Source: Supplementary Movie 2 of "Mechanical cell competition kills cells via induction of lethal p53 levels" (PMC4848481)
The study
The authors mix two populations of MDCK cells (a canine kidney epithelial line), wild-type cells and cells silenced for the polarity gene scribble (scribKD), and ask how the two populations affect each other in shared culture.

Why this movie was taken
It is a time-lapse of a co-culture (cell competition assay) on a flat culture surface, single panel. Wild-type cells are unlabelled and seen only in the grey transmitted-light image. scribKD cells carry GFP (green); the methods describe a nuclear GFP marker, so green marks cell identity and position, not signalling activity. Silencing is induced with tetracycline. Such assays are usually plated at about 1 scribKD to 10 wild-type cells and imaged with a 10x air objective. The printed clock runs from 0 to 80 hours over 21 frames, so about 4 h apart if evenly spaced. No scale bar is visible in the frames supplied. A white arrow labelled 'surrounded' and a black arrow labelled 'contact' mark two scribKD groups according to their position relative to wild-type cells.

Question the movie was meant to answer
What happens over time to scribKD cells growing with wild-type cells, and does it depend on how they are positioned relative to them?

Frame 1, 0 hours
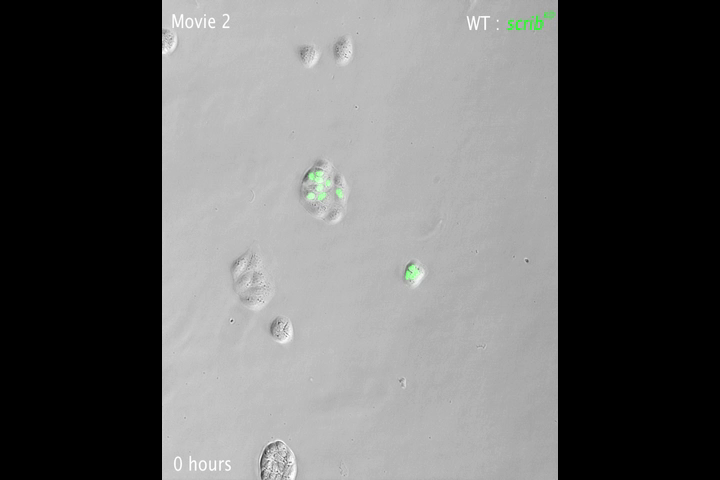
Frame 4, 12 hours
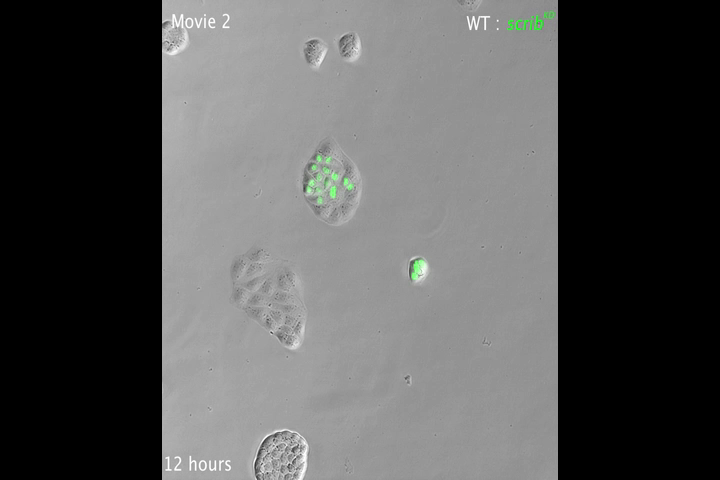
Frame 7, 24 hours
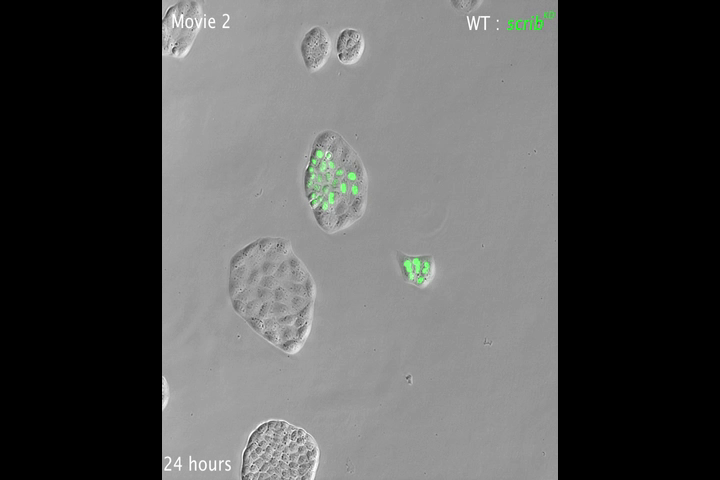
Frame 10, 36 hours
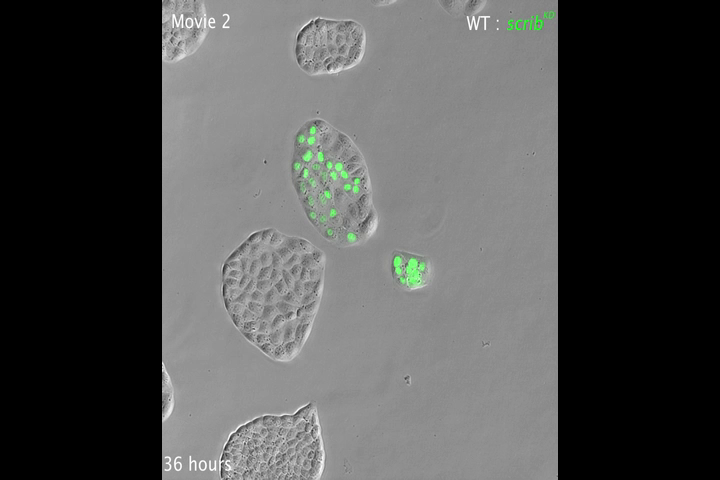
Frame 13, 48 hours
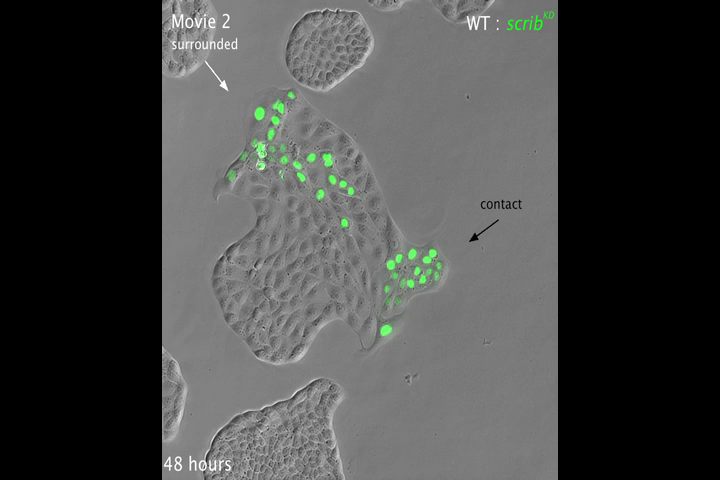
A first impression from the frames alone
Resident wild-type cells are tolerated for about 40 h; displacement begins when a separate, larger wild-type island arrives. Seen: unlabelled cells touch scribKD cells in the mixed island from 0 h, yet scribKD nuclei rise from about 8 to 26 and are not visibly pushed. Displacement and narrowing begin within about 4-8 h of contact with the large island at 40 h. Inference: the outcome may depend on the size or mechanical strength of the wild-type collective, on meeting from two opposing sides, or on a newly formed contact, rather than on genotype contact alone. Slow scribble depletion after induction could give the same timing, because collision time and culture time are confounded in this single island.

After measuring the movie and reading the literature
Loser cells are pushed late; cause unresolved
In one mixed island, Scribble-depleted cells lived beside normal cells for about 40 hours without being pushed and were squeezed into a band within hours of a second normal island arriving, but another movie shows such an arrival doing nothing for about 16 hours, so a newcomer alone is not enough and slow loss of Scribble is a likely, untested reason.

The causal tests are missing: no Scribble measurement, no independent control of collision time, and no stated induction offset for each movie. What follows is one island in Movie 2 plus comparisons.

Seen. In a mixed island, green scribble-knockdown cells touch unlabelled wild-type cells from the start. Between 16 and 36 h the green domain grows from 43% to 60% of the island, and the resident-side edge is nearly steady to 40 h. A larger wild-type island meets it at 40 h. By 52 h the newcomer-side edge has moved 29-37 px and the band has thinned from 42-64 to 15-20 px; the resident side moved 2 px outward in one window and 7 px inward in the other. Debris excludes drift over frames 3-14. Whole-patch density did not rise, so displacement is shown and compaction is not.

Does it repeat? Green cells lose no ground before collision in 3 of 3 mixed islands measured (Movies 1, 2, 7), though Movie 7 offers only about 3 h. A wild-type arrival is followed promptly by displacement in 3 of 4 dated contacts: Movies 2, 4 and 7. The exception is informative. In the Movie 8 control a wild-type island touches a green group by 12-16 h, but the interface stays within about 8 px until 32 h and then moves 36 px by 44 h. A new contact is therefore not sufficient.

My leading account, at about 50%, is that green cells become movable as silencing matures, and that the newcomer then triggers movement and closes the free side. Induction starts roughly a day before imaging under the standard protocol, and protein is reported to fall progressively in a related study. The isolated green group in Movie 2 spreads without wild-type contact. Several measurements go against it. Movies 4 and 7 respond early on their own clocks. Movie 2 residents stay quiet for 12 h while green cells spread. Movie 8 cells barely flatten before moving. Movie 1 neither flattens nor compacts. A size rule is weakened by a small wild-type clone that advances in Movie 4, but Movie 8 arrivals were small, so it is not excluded.

The source paper reports that contact is tolerated, enclosure is lethal, and migration starts at contact. In what I read it does not compare residents with newcomers or discuss the delay. What is left as new is that contrast and the Movie 8 lag, a new case of known behaviour. Staining Scribble over time and releasing barriers at set induction times would decide it.

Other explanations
A. Ordinary contact-induced migration at the newly met front plus enclosure, no timing component (about 25%): for, Movies 2, 4, 7 (3 of 4 dated contacts prompt), published n=6 contact lines (Fig. 2e), newcomer side moves 29-37 px while residents barely move; against, Movie 8 waits about 16 h, and residents in Movie 2 are also wild type and do not move. B. Contact history: old interfaces quiet, new ones active (about 10%): for, 3 of 3 mixed islands quiet before collision and (b) above; against, the Movie 8 new interface is quiet for 16 h. C. Size or strength of the wild-type collective (about 10%): for, newcomer about 9.7k px against about 3.7k px of resident area at 28 h, and the Movie 8 arrivals were small and grew before movement started; against, a clone of roughly 15 WT cells advances in Movie 4. D. GFP-negative residents are scribKD cells (about 4%): GFP is uneven, untested by staining. E. Artefact (below 1%): debris excludes drift for frames 3-14.

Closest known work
Nearest: PMC4848481, the source (opened): same cells and field; contact tolerated, enclosure required, migration on contact. Left as new: quiet resident flank versus moving newcomer flank in one island, and the about 16 h lag after contact in Movie 8. PMC8137148 (opened, passages): scribble-silenced MDCK losers in colonies; silencing begun 24 h before imaging with progressive protein loss; tissue organisation does not change the end result of mechanical competition; no island-collision analysis in the passages read. Abstracts only, not opened: PMC9276766 (tissue collisions, pressure and density gradients), PMC12133594 (force transmission in competition).

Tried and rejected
Phase-correlation drift was unstable; debris was used instead (frames 3-14 only). Hull area after collision was rejected as a compaction measure because the band becomes thin. Nuclei at the junction of the two groups in frames 11-13 are assigned arbitrarily. First Movie 7 threshold lost many nuclei, redone in a check. Movie 1 island segmentation failed and is not used; Movie 1 nuclei per area are near the detector's minimum spacing, so its constancy is weak evidence. Movie 8 was first judged by eye as compacting at 36-44 h; measurement puts movement at about 32-36 h and area per nucleus does not fall (57 to 72 px), so 'compaction' is replaced by 'displacement'. My earlier 70% for the timing account was too high and is lowered. A size requirement is weakened, not excluded.

